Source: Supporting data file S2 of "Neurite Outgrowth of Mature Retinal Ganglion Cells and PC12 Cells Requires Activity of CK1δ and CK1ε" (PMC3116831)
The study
The authors ask what role the protein kinases CK1δ and CK1ε play in neurite growth, using adult rat retinal ganglion cells (RGCs) and the PC12 cell line. Rats received an optic nerve cut plus a lens injury, which puts RGCs into a growth-active state; retinas were dissociated five days later and cultured on polylysine and laminin.

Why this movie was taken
It is the inhibitor recording, paired with a vehicle control (file S1: DMSO plus transfection reagent). After 48 h in culture, cells were placed in a flow-through chamber and given 5 µM D4476, a CK1δ/ε inhibitor, with transfection reagent. Single greyscale panel, transmitted light (phase contrast or bright field), 40× magnification, no fluorescent marker. The paper states 4 h of recording; the frames carry a treatment label, a clock in minutes (210' in the last usable frame) and a 100 µm scale bar. The movie opens with a title card, which is not data. The frame interval is not stated, and whether pre-treatment frames are included is unsure.

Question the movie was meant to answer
How do the neurite, growth cone and cell body of an RGC behave over time in the presence of D4476?

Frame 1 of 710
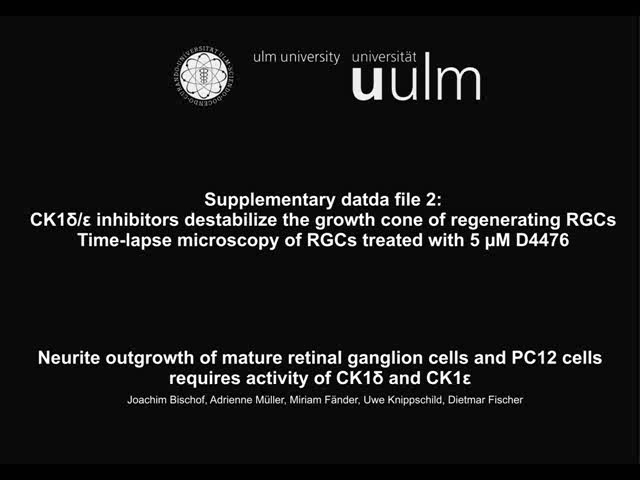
Adult retinal ganglion cells normally regrow axons poorly, but here the optic nerve cut and lens injury have pushed them into a regenerative state, so that in culture on laminin they extend neurites again. At each neurite tip a growth cone does the work: actin polymerises at its leading edge and flows rearward, integrins bound to laminin probably give that flow traction, and microtubules advance from the shaft to consolidate new length. The cell body supplies membrane and protein along those microtubules. Extension therefore depends on balancing protrusion, adhesion and microtubule stability.

CK1δ and CK1ε are serine/threonine kinases that, in other cells, phosphorylate tubulin and microtubule-associated proteins such as tau, among many other targets. D4476 competes for their ATP site, though it also inhibits other kinases such as ALK5, so a response alone would not prove which kinase is responsible. If their activity sustains the growth cone, the cone should stall, collapse or retract while the soma survives; general toxicity should also damage the soma.

No cell is visible yet, only a title card. Its statement that inhibitors destabilise growth cones is the authors' conclusion, so the neuron's starting state remains unknown until the recording begins.

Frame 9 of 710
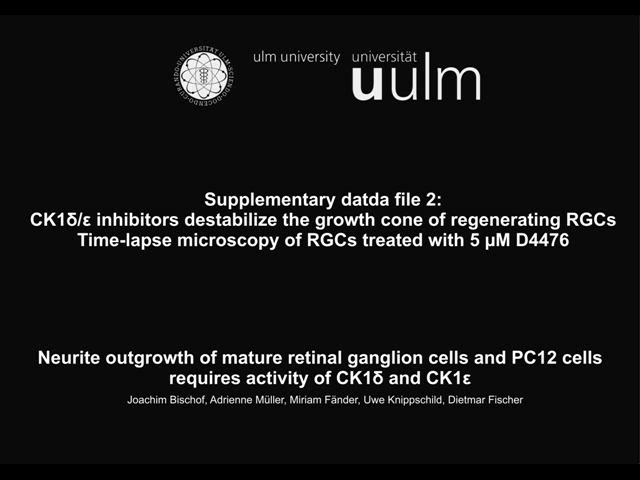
The neuron has not yet come into view: the title card is unchanged, so this interval says nothing about the growth cone, neurite or soma, and no experimental time can be assigned to it.

When recording begins, the state of the growth cone in the first frames will matter most. A spread cone with moving filopodia and lamellipodia would show that the cell was still growing, so that any later stall or retraction could be read as a change. A cone already collapsed would leave open whether D4476 had acted before imaging or the neurite had simply paused, as regenerating axons often do in culture. Even a clear change in one cell needs the vehicle recording beside it, because flow, the transfection reagent and light exposure could also disturb a cone.

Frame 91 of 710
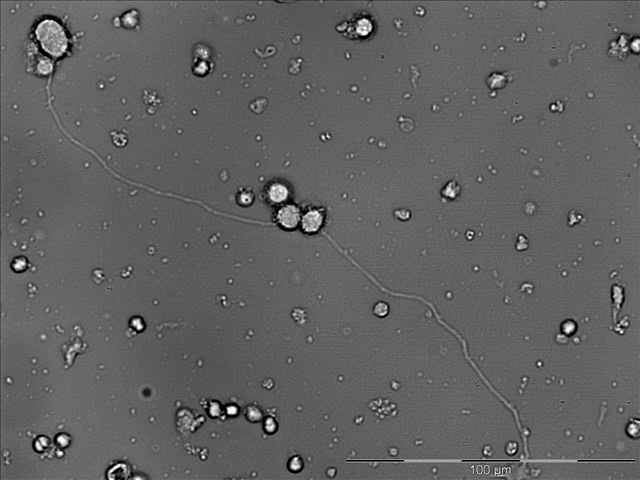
A regenerating neuron, probably an RGC, has built a long, thin neurite and still carries a spread growth cone as recording opens. The largest soma, about 12-15 µm across by the scale bar, gives rise to a process that runs roughly 100 µm to a cluster of three round cells. A process of similar calibre leaves the far side and continues about as far again. The simplest reading is one axon of over 200 µm passing beneath or beside the cluster, but a cluster cell could have sent out the second segment.

Both segments are smooth and unbeaded, so the shaft shows no sign of fragmenting, and microtubule bundles probably keep it continuous. The gentle bends probably record past steering and adhesion to laminin. The smaller round bodies are probably other retinal cells and debris from dissociation.

At the field's edge the distal process widens into a cone about 13 µm across, with a flat veil and projections reaching to one side. That shape is typical of a cone that is probing and adhering, probably through actin-driven protrusion, but the field cuts off its front. With no clock or treatment label shown, this could be a state before or after D4476, and one view reveals no motion.

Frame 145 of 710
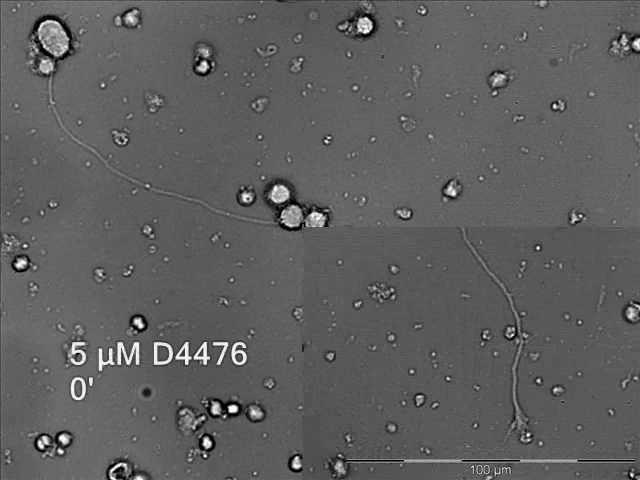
The axon was growing before D4476 and enters exposure with a splayed growth cone. Across the unlabelled frames its cone crept out of the field and left smooth shaft behind, while the soma stayed in place. When the 0' label appears, a view farther along the same neurite shows the tip about 25 µm past the original field edge, with finger-like projections, probably filopodia, on one side. The base of the cone lies about 20 µm beyond its first position, measured against shared particles.

Laminin adhesion, actin-based protrusion and microtubule advance were therefore probably carrying the tip forward, with microtubules turning cone into shaft. If the unlabelled frames play at the same pace as the later clock, the rate was up to about 1 µm/min, but they carry no time of their own.

The soma is stationary and the shaft unbeaded, so this is a usable baseline: a growing axon attached to an anchored cell body. The unlabelled frames appear to be pre-treatment. The inset hides the segment just past the cluster, so any later break there would be missed.

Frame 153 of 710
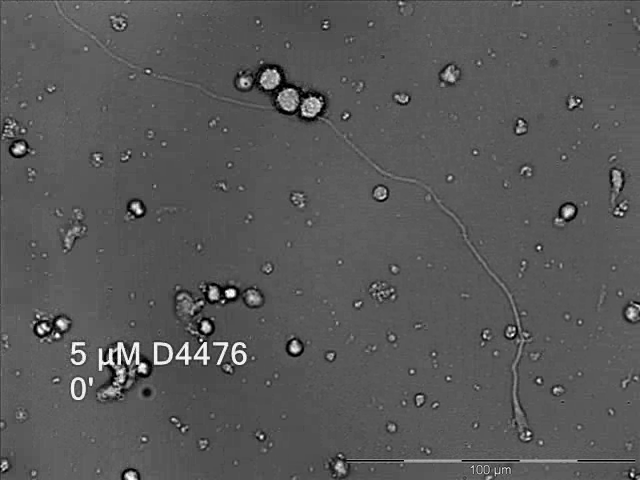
The growth cone has narrowed from a splayed fan to a slimmer, club-shaped tip within about 3 minutes, while thin projections persist along one flank. The tip itself stays beside the same small particle, so the axon has neither clearly advanced nor retracted. The longer filopodia have probably withdrawn or folded in as actin assembly lagged behind rearward flow, or as adhesion to laminin weakened.

This could be the first response to D4476, but cones also narrow spontaneously between bouts of spreading, as the vehicle-treated cone in the companion recording does, and a kinase effect would first need the drug to enter the cell. Only a sustained loss of spreading would favour an inhibitor effect.

The axon is continuous from the cell cluster to its tip, so the inset hid no break there. Its smooth shaft suggests that the microtubule core is holding. The soma has left the field, so its health can no longer be checked.

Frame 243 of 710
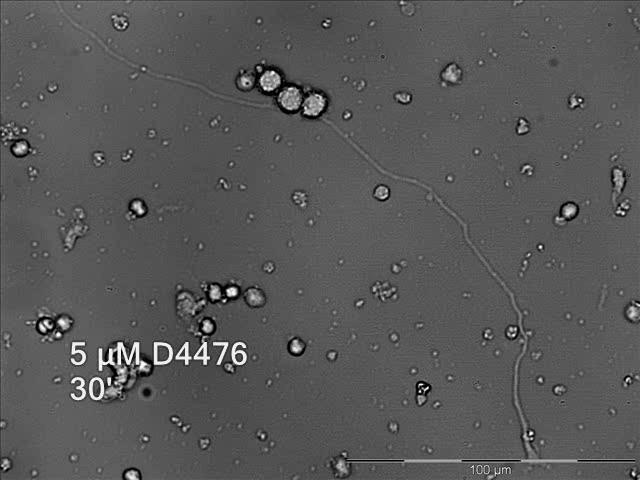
The axon kept growing through the first half hour of D4476, then its cone stalled without collapsing. The tip moved from beside the small particle to roughly 10 µm beyond it at about 0.4 µm/min, and the club-shaped stretch behind became slim shaft as microtubules probably bundled there. The narrowing in frame 153 therefore looks like part of a normal growth cycle.

On the way the cone kept probing: it re-splayed more than once and threw out forked projections up to about 8 µm to one side. From the change to 30' onward it made no net gain over some 15 minutes, yet it still spread and sent filopodia past the scale bar. The stall is thus a loss of forward progress, not of protrusion; laminin traction or microtubule advance may have become limiting. The advance was already slower than the apparent pre-drug rate, but the vehicle-treated cone also slowed after about an hour, so slowing alone does not point to the inhibitor.

The shaft remains continuous and unbeaded. Either the inhibitor has not yet reached an effective level, or the cell tolerates it at first; the soma remains out of view.

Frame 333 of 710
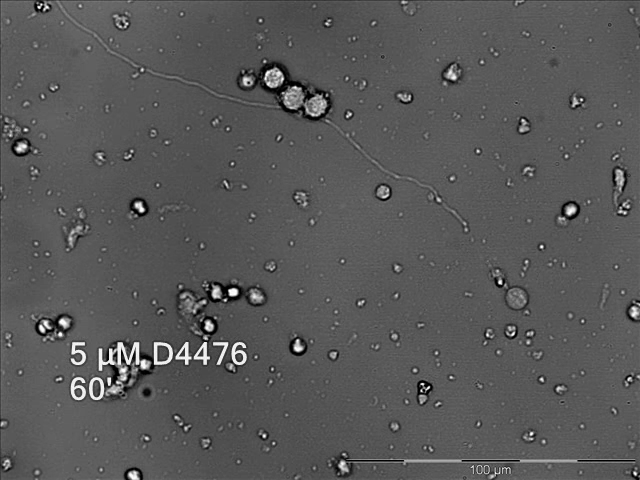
The axon has switched from a stalled but spread cone to abrupt loss. About 58 minutes into exposure the cone rounded up in under a minute, swellings appeared along the shaft behind it, and the tip was reeled in by about 60 µm within some 8 minutes, roughly 7 µm/min. The retraction bulb swelled from about 5 to 8 µm on the way, probably gathering the axon's membrane and cytoplasm. It stopped beside a particle lodged on the shaft. The link behind it then thinned and beaded, and parted about ten minutes later, leaving the bulb as a spheroid on the laminin and a proximal stump ending in a small knob. About 85 µm of shaft is gone, while particles that lay beside it remain in place.

Actomyosin tension probably reeled the axon in once adhesion or the microtubule core gave way. In a neuronal cell line, bulbs form when detached filopodia are pulled in by contraction, with microtubules still intact (PMC3705140), so microtubule loss cannot be assumed. Lost CK1 activity could cause this, but the particle had landed on the shaft about 7 minutes earlier, so a mechanical disturbance remains possible.

The shaft before the cluster stays continuous, so damage is so far distal. Soma health remains unknown.

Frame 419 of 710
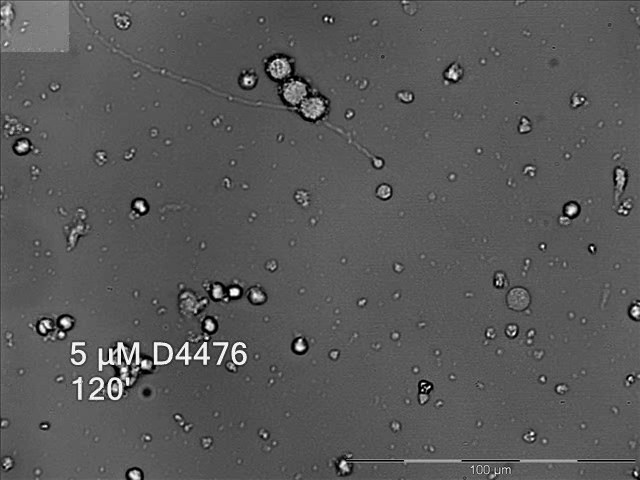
The axon is still dying back, and from about 90' it contracts from both sides toward the cell cluster. The broken stump has retracted a further 35-40 µm, leaving only about 25 µm beyond the cluster. The tip moved slowly at first, peaked near 1.7 µm/min soon after 90', then slowed near 120'. Its small knob has rounded into a retraction bulb about 4 µm across, which probably gathers membrane from the lost length.

On the soma side, beads on the shaft sat still until about 90' and then slid toward the cluster: about 9 µm near the edge of view, falling to about 3 µm near the cluster. A graded shift of this kind means that the proximal shaft is itself shortening, with the cluster region as its anchor, so change is no longer purely distal.

The distal shaft turned wavy as it shortened, so it buckled instead of being drawn taut. Actomyosin is probably compressing a core that no longer resists it, while laminin contacts release in sequence. The cluster cells have swung slightly, possibly pulled by the axon.

Neighbouring particles stay put, which makes flow a weaker explanation. Sustained withdrawal fits lost CK1 activity, but die-back after the break could look the same. No soma can be recognised.

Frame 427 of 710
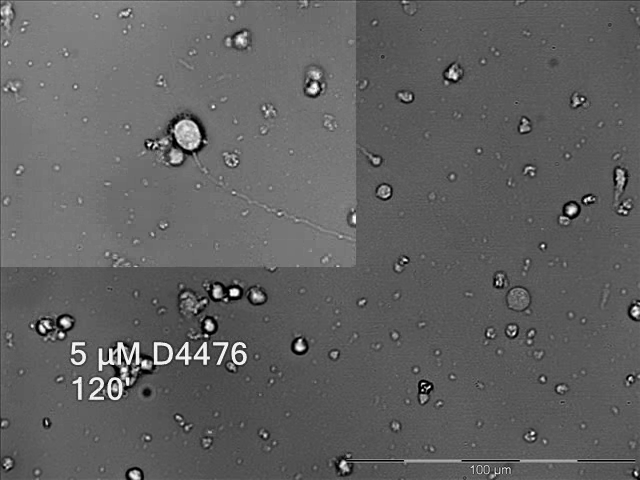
The neuron's cell body is intact but has been dragged about 29 µm along its own axon since it was last seen at 0'. Against fixed particles it now lies much nearer the cell cluster, and the once curved first stretch of axon runs straighter. The soma had not moved before treatment. The sliding of beads in the proximal shaft from about 90' suggests that much of this happened in the past half hour. Its present place was still empty just before this view opened, so some minutes probably went unrecorded between the two views.

The axon, probably through actomyosin contraction, is therefore pulling on a soma whose laminin contacts have yielded. Shared particles and the small attached cell confirm that this is the same cell, with its process still continuous to the cluster roughly 80 µm away.

The soma is still bright and sharply bounded, about 12 µm across, with no swelling or rupture. That argues against outright lysis, although shape alone does not establish viability, and the knobs on its surface could be adhering debris or small blebs. Small beads extend back nearly to the soma, so the remaining shaft is altered too. They are probably stalled organelles or membrane slack, and might precede further loss.

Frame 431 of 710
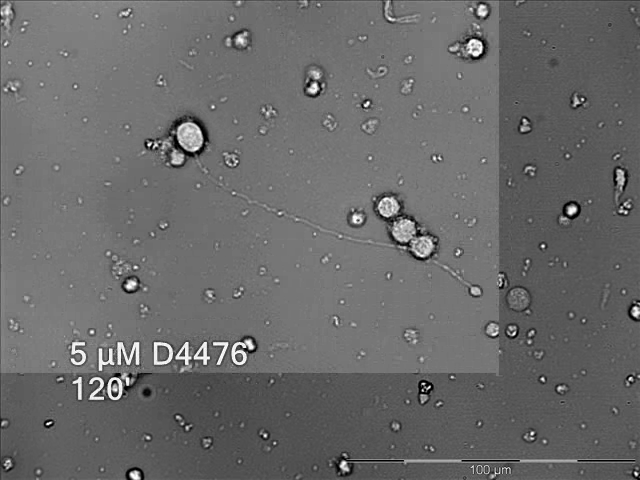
The whole remaining neuron can now be seen at once, a shortened axon still joined to its displaced cell body. The terminal bulb lies 4-5 µm closer to the cell cluster than in the previous view, judged against a small round cell. That step appears with the change of view, and the bulb is steady on either side of it, so it reflects unrecorded time and gives no rate. The stump beyond the cluster is down to about 20 µm.

About 80 µm of beaded shaft still links the soma to the cluster, and the stump leaves the far side in line with it. This favours one axon passing the cluster, although the crossing itself is hidden. Less than half of the axon's greatest length remains. The bulb still probably stores membrane recovered from the lost shaft, while the persisting proximal shaft may keep a more stable microtubule core or firmer adhesion.

The soma remains round and sharply bounded. The neuron is losing axon length and soma anchorage without bursting, which fits failing cytoskeleton or adhesion better than lysis, without identifying CK1 as the cause.

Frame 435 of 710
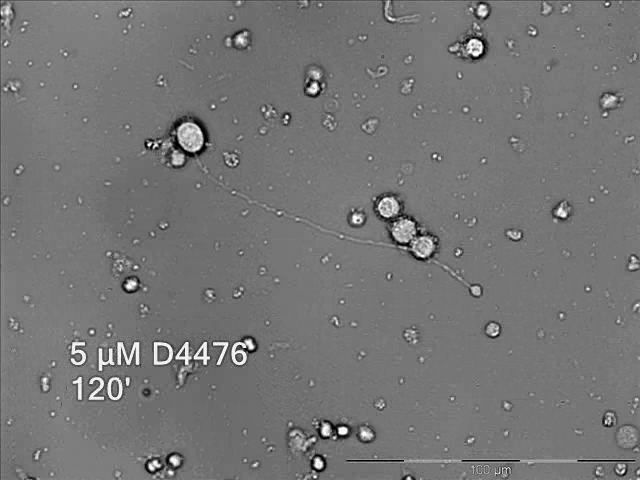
The axon has not measurably withdrawn further. Its terminal bulb sits the same distance from the small round cell beyond it, and less than 2 minutes have passed, so this is almost the same moment seen in a wider view and not a true arrest.

That view puts the whole remaining axon in one field. It runs about 110 µm from soma to bulb, passing the cell cluster, with no visible gap outside the cluster itself. Beyond the bulb only a very faint, broken thread lies along the axon's former course, and a pale sphere about 8 µm across lies roughly 70 µm away. The sphere's size and distance fit the spheroid shed at the break (frame 333), once later retraction is added. If so, the detached piece stayed stuck to the laminin as a sealed membrane remnant while the connected stump shortened, and the thread is probably membrane or adhesions left behind.

The soma is still round and sharply edged, and the proximal shaft beaded but continuous. Failure shows in the axon and in the soma's grip on its substrate, without showing that CK1 loss is responsible.

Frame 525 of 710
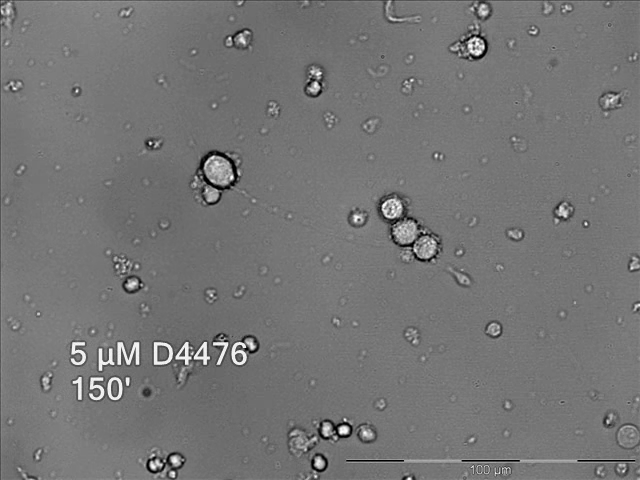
The axon keeps shortening from both ends, and the soma's slide toward the cell cluster is now seen directly. It moved about 15 µm along the axon's line, steadily through late 120' and into 150', at about 0.4 µm/min, adding to the 29 µm it had already covered. The small attached cell moved with it while nearby particles stayed put, so drift or flow is unlikely. Beads close to the soma shifted further than those nearer the cluster, so the proximal shaft is contracting. Actomyosin tension is probably pulling a soma whose hold on laminin is weaker than that of the axon near the cluster. A very faint straight thread trails from the soma toward its earlier resting place, probably a retraction fibre drawn out from contacts that have not let go.

The terminal bulb withdrew only about 6 µm and became spindle-shaped, perhaps as it gathers shortening shaft. The shaft itself has become very faint, but neighbouring particles have blurred too, so a focus change could hide an intact axon.

The soma remains sharply edged, with no rupture. Anchorage and tension now involve the whole neuron, still without identifying CK1.

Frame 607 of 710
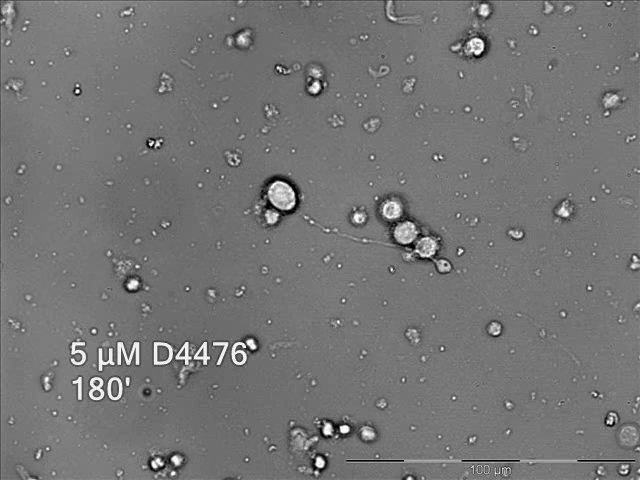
The whole neuron is still collapsing along its axon, and faster than before. The soma slid another 23 µm or so toward the cell cluster, roughly 0.65 µm/min, while the cluster itself stayed put. The terminal bulb withdrew 7-8 µm and rounded up almost against the cluster, so the soma-to-bulb span fell from about 92 to 61 µm, with most of the loss at the soma end.

Beads on the proximal shaft have drawn closer together near the soma, which supports contraction within the shaft, probably driven by actomyosin, with the cluster region acting as an anchor. A granular body beside the soma stayed behind as it left, while the small attached cell travelled along. The soma's hold on laminin has evidently given way.

The beaded shaft is visible again as a continuous strand to the cluster, so its faintness at frame 525 was focus, not loss. The soma remains sharply bounded without rupture, arguing against lysis but not establishing that CK1 inhibition is the cause.

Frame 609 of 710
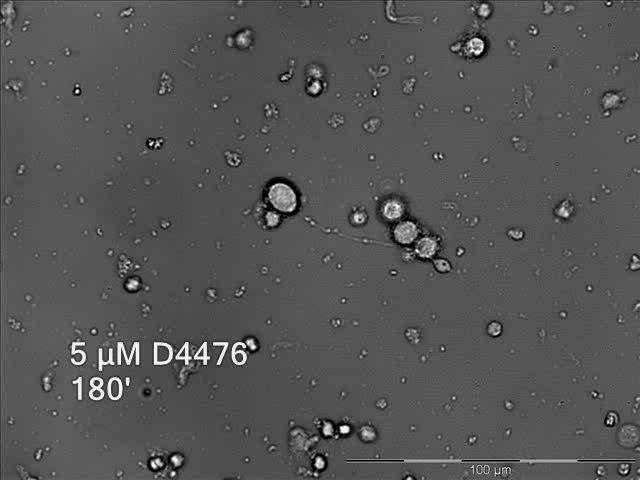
The neuron did not measurably change over this very short interval. The soma and its attached small cell moved less than 1 µm toward the cluster, and the terminal bulb stayed beside it, so contraction has probably not stopped but cannot be timed here. The beaded shaft still joins the soma to the cluster, and the soma remains sharply bounded. The exposure and focus shifted, so differences in contrast do not indicate a change in the cell.

Just before the shift, the dotted thread beyond the bulb could be followed for about 50 µm along the axon's former course, roughly toward the pale 8 µm sphere, which is still in place. The thread is barely detectable now, probably because of the focus shift. It is probably membrane and adhesion remnants left on laminin, so parts of the axon seem to have torn from their contacts rather than released them cleanly. This supports the sphere being the shed fragment, but does not identify CK1 as the cause.

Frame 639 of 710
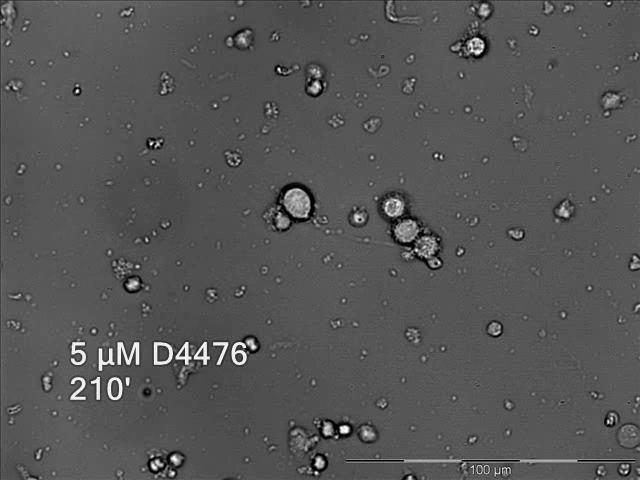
The neuron is still contracting along its axon, but the movement of its soma has slowed to about 0.4 µm/min. The soma slid about 5 µm toward the cell cluster, while the terminal bulb drew in about 3 µm and became smaller and tighter against the last cluster cell. The soma-to-bulb span is now about 52 µm, down from roughly 61 µm, and the cluster has barely moved, so it or the laminin contacts beside it probably still anchor the axon.

The chain of beads on the proximal shaft shifts as the soma advances and shows no slack. A small, ring-shaped fragment lies against the first beads, but it appeared beside them in one step early in this interval, just after debris drifted past, and is more likely lodged debris than folded axon. The rest of the shaft is a very faint strand; thinning, focus or both could explain this. Tension may be falling as the shaft shortens, or the soma may still be partly held.

The soma remains sharply bounded without rupture, so the cell is losing its shape and anchorage rather than lysing, although its viability is untested.

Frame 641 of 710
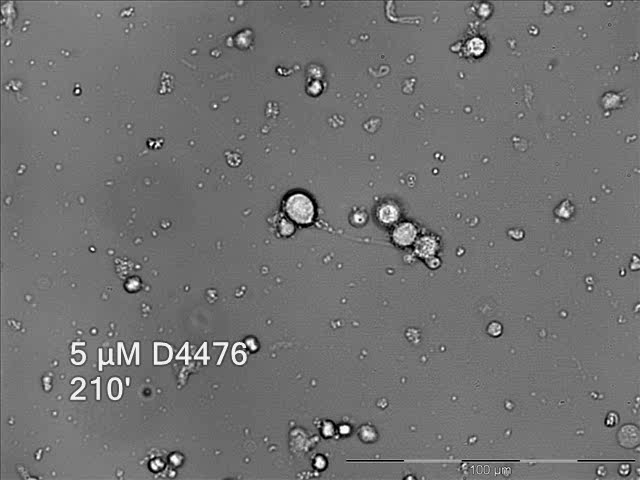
The axon's two ends have moved closer together in a single step. The soma and its attached small cell shifted about 2 µm, swinging toward the axon's line. The two cluster cells nearest the soma pivoted about 1-3 µm the opposite way along the axon, around a last cell that stayed fixed beside the bulb. Neighbouring particles did not move. Convergence fits contraction of the shaft, probably by actomyosin, better than uniform flow, although both groups share a sideways component, so a brief mechanical disturbance is possible.

The shaft is visible again as a row of beads leading into a continuous strand, so the faint axon was intact. The small fragment lodged near the soma now lies in line between the soma's base and the first beads; the approaching soma has probably pressed it against the shaft.

This shift appears as one step with a change in exposure, so a recording gap is likely and no rate can be given. The soma remains sharply bounded, without rupture.

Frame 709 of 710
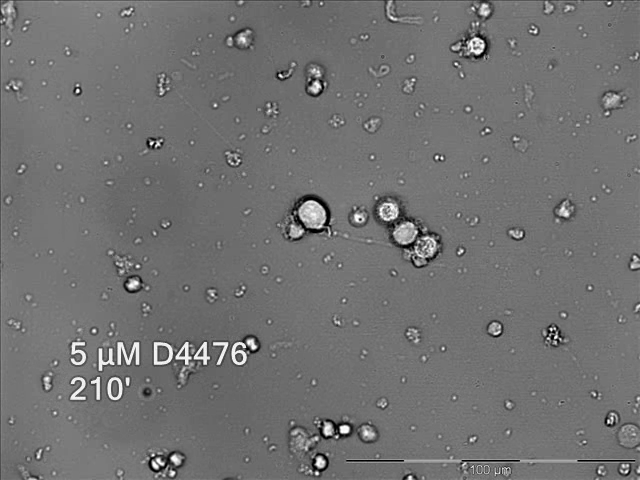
The neuron keeps contracting from both ends, with no new growth cone by the end of the recording. The soma moved about 5 µm toward the cell cluster, while the terminal bulb withdrew 4-5 µm the opposite way and flattened beneath the last cluster cell. Their span fell from roughly 50 to 41 µm. The soma is slower than at its fastest, about 0.2 µm/min, as tension drops or the bulb meets resistance.

The cluster barely moved and the ends converged, so one-way flow cannot explain this, although loose debris drifted nearby. Actomyosin is probably shortening the beaded strand. The fragment lodged at the soma's base has become a short hook, squeezed between the soma and the shaft. Behind the soma, a faint straight thread over 30 µm long still points to the area it first occupied, probably a retraction fibre, which suggests that some laminin contacts held while the rest of the cell was dragged away.

The soma stays sharply bounded, so the neuron loses its axon and anchorage without visible lysis. This fits CK1 inhibition destabilising the axon, and the vehicle-treated neuron kept its axon over the same period, but one cell on each side cannot exclude other kinase targets or handling effects.

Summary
A regenerating RGC axon extends when actin-driven protrusion, laminin adhesion and microtubule advance at the growth cone outweigh contractile tension along the shaft. This neuron probably had a single smooth axon of over 200 µm, passing a cluster of round cells, and it was growing from a stationary soma before the 0' label. In D4476 the cone advanced about 10 µm more and stalled near 30', still spread and probing. At about 58 minutes it rounded up in under a minute and was reeled in by about 60 µm; the beaded link behind the bulb then parted, leaving the bulb behind. From about 90' the rest contracted from both sides toward the cluster. By 120' the stump had shrunk to about 20 µm past the cluster and the soma had been dragged about 29 µm; by the end of the 210' period it had moved a further 50 µm, leaving a 41 µm span. Growth had given way to contraction, probably actomyosin pulling against weakened adhesions, microtubules or both. The soma stayed sharply bounded, with no visible lysis and no new cone.

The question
The movie answers this partly. It clearly describes one neuron in D4476: growth then stalling (frames 145-243), cone collapse, retraction and shaft breakage in early 60' (frame 333), die-back with contraction of the proximal shaft (frame 419), and a displaced, still moving soma (frames 427-709). The soma's outline stayed intact whenever it was in view, though its viability was not tested. It was out of view during the collapse and the start of its own displacement.

In the vehicle recording, one neuron kept its axon and a nearly stationary soma to 210'. Its cone also narrowed, re-spread and made little late progress, and its distal end thinned beyond a growing swelling. Stalling is therefore not specific to the inhibitor; collapse, breakage and soma dragging were seen only with it. This still does not prove a CK1 effect: there is one cell per condition, D4476 also hits other kinases, and a particle landed on the shaft about 7 minutes before collapse.

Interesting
1. The soma was pulled along its own axon by nearly 80 µm in all (frames 145, 427, 607, 709), while nearby particles stayed put. The movement is certain. Bead shifts graded along the shaft make shaft contraction with failing soma adhesion probable. Loss of the microtubule regulator XMAP215 makes frog axons retract, and blebbistatin rescues them (PMC3907036); it should stop this movement too, and traction force imaging could show which anchor yields.

2. A spread, active cone collapsed within a minute after nearly an hour in D4476. The delay could reflect slow drug entry or gradual loss of phosphorylation on microtubule or adhesion proteins, but the particle is a rival cause, so my confidence is low to moderate. In non-neuronal cells D4476 reportedly did not depolymerise microtubules (unpublished data cited in PMC4061085), so the weak point may be adhesion or contractility. Tests include live tubulin and EB3 imaging, drug washout, CK1δ/ε knockdown, a chemically different CK1 inhibitor and an ALK5 inhibitor as a control; IC261 should be avoided, as it depolymerises microtubules itself, perhaps independently of CK1 (PMC4061085).

3. A sphere of about 8 µm, probably the shed bulb, persisted into the 210' period, and thin threads marked both the old axon path (frame 607) and the soma's wake (frame 709). The cell may have torn from its adhesions and resealed. Identity is moderately likely. Membrane and integrin labelling before treatment would test it, and a calcium reporter could show whether the fragment stays sealed.

